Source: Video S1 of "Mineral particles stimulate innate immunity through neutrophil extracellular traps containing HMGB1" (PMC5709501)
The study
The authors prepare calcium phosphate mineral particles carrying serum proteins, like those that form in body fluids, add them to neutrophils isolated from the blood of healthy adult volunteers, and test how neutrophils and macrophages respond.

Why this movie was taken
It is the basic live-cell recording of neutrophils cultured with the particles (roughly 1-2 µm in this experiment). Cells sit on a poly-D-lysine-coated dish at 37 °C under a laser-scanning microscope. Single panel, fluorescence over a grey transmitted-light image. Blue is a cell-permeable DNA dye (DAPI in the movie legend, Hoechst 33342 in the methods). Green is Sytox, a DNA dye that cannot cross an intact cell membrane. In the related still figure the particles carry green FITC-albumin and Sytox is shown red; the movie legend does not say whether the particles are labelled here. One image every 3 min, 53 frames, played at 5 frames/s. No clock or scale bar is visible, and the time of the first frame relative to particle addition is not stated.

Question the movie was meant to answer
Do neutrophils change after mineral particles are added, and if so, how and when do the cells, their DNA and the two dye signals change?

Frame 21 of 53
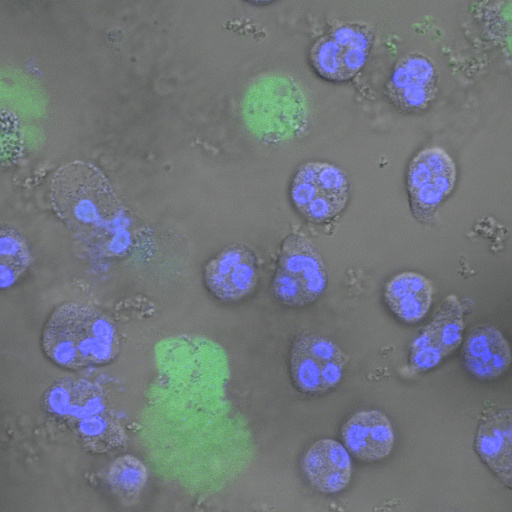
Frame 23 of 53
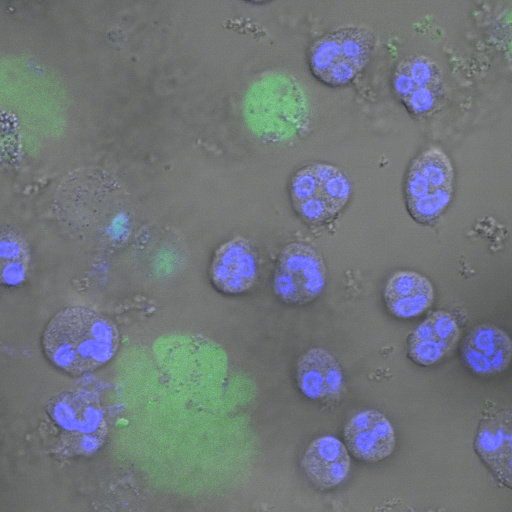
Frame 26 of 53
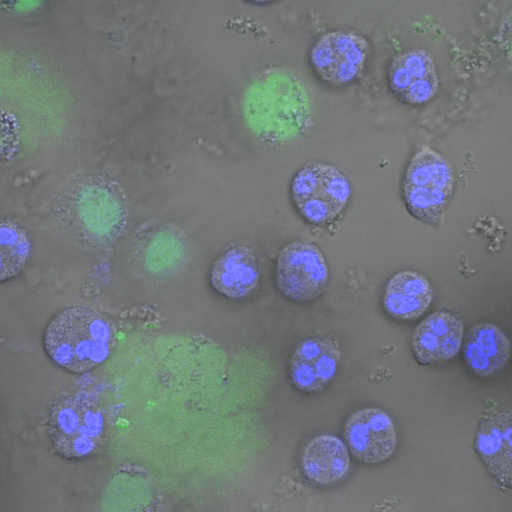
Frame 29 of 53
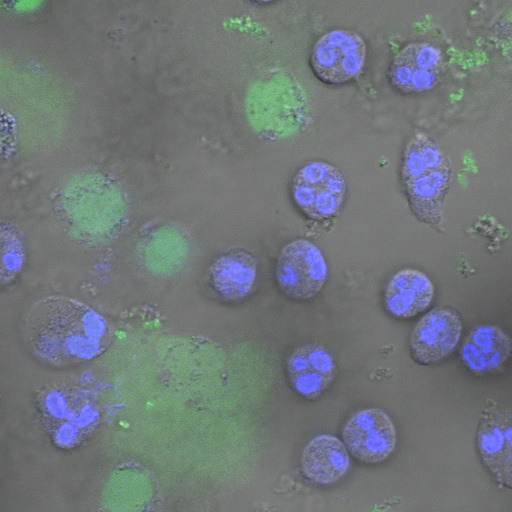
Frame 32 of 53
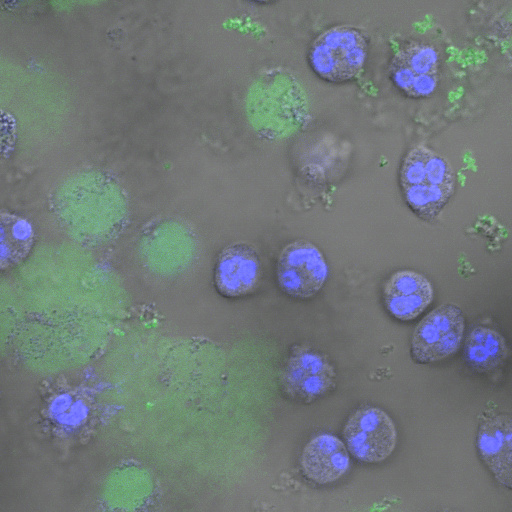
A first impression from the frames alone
Granules and released DNA separate: granules stay at the cell footprint while chromatin leaves or pushes them aside. The three-lobed cell leaves a nearly fixed ring and scatter of granules for about 90 min while DNA spreads beyond it. The upper lower-left cell leaves granules in a band with DNA on both sides. The four-lobed and central cells leave granular residue with a Sytox cloud displaced to one side. In the first remnant, dark granules end mostly at the rim. NETs are known to carry granule proteins, so visible separation suggests that intact granules are anchored to cortex or dish, or excluded by the swelling gel, while only soluble protein could accompany DNA. Displacement in different directions argues against bulk flow and fits rupture at one weak site.

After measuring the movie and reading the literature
Bursting neutrophils leave granules behind as DNA spreads
In all six burst neutrophils examined closely in one movie, DNA spread beyond the old cell outline while most visible granule-like dots stayed there; counting supports this clearly in two cells, weakly in two, and not at all reliably in the other two.

Three tests the mechanism needs could not be run: a granule marker, a depth stack, and a test of attachment. What follows concerns granule-like puncta in one plane of one movie.

Neutrophil traps are usually described as mixed chromatin and granule components. Here the visible puncta and the spreading DNA largely part. By eye this is so in six of six spilled cells examined. Counts support it clearly in two, with small numbers in two more, and are unusable in two: mineral contaminates the four-lobed footprint, and the central cell has 12-20 puncta outside against 16-21 inside.

The clearest is the three-lobed cell. Sytox enters at frame 19; one lobe leaves first. Over the next half hour 33-36 puncta remain in the old outline and 1-2 lie in the larger outer cloud. The pattern moves only with the stage for 87 minutes, while the count falls to 17. In the upper lower-left cell it is 60-73 against 5-9.

Separation is incomplete. DNA also stays in the three-lobed footprint, at or above the outer level. Green at single puncta is only 0-7% lower than around them. In two cells with DNA still confined, lobes swell separately and granules gather in the seams, suggesting displacement by chromatin. But in two other confined remnants granule-rich areas are as green as smooth DNA, and the first remnant is more mixed than the first reader wrote. Displacement is therefore not a general rule here. Lasting anchoring is not shown either: one clump blurs out of focus at frame 43.

Debris is unlikely, since puncta pre-exist in living cytoplasm. Masking is unlikely, since puncta show inside bright Sytox globes. Drift is about 2 pixels and clouds leave in different directions. Depth remains the serious rival: granules above or below the plane would be missed. That only soluble granule protein accompanies DNA is untested.

The paper's text passages do not mention this, but Fig. 1C shows Sytox-poor granular rings beside Sytox globes at 124 minutes, without comment. Video S2 cannot test it. Figures 2, 3 and 5-8 were not opened.

The nearest opened work is in eosinophils, which deposit intact free granules when dying this way (PMC9301467). Chromatin swelling as the driver is known (PMC6138659), as is elastase release from intact granules (PMC4471680). What is left is a timed view in live neutrophils. The observation stands; the mechanism is only partly supported, and the case is a new example of a known kind.

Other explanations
(a) Depth: granules settle near the imaged plane, or travel out above or below it, so the outer cloud looks empty. About 25-30%; no depth stack of these events exists, and puncta loss (36 to 17) plus the blurred clump show focus matters.
(b) Puncta are other endomembrane vesicles, not granules: about 15%; would leave the separation but change its meaning.
(c) Mineral or debris: about 5% for the pattern as a whole. For: mineral contaminates the four-lobed count. Against: puncta pre-exist inside cells; mineral is refractile and turns green. The faint blue tint of puncta is supportive in most cells but absent in the four-lobed cell at f35 (4.9 vs 4.2).
(d) Optical masking: about 5%; puncta are visible inside bright Sytox globes and two granule-rich areas are undimmed.
(e) Bulk flow or drift: about 5%; drift about 2 px and clouds go different ways.

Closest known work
Nearest opened: PMC9301467 (passages). Eosinophils dying with DNA traps deposit intact free granules, some touching the DNA. Same kind of outcome; differs in cell type and in fixed electron microscopy. Left as new: a timed view in live neutrophils of granule-like puncta keeping their place while DNA spreads, in one movie.
PMC6138659 (passages): live neutrophils, chromatin swelling ruptures nucleus and membrane; NETs co-localise with MPO. Same driver; no granule position in passages read. The MPO co-localisation limits any claim that granule material stays behind.
PMC4471680 (passages): elastase leaves azurophilic granules whose membranes stay intact, MPO remains in granules early. Compatible; does not follow granules after rupture in passages read.
PMC5423591: live imaging; states that chromatin, cytoplasm and granule components mix.
PMC10418979, PMC8458647: opened, nothing on granule position in passages read.
PMC7132277 and PMC2063942 were unavailable and may hold closer descriptions.

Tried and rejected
Unregistered correlation of the footprint decays from 0.85 to 0.07; shift-corrected it holds at 0.49. Correlation alone is weak evidence: an empty patch also correlated at first (0.74, 0.65, then 0.09). The upper lower-left band falls to 0.29 by f53. Texture-green rank correlation rejected: overlay noise raises texture in green areas. Misplaced central and bottom ellipses were redone. The four-lobed puncta count was dropped for mineral contamination and the central count because the outer count did not start at zero. Summed frame-to-frame drift was unusable across the frame 1-2 jump.

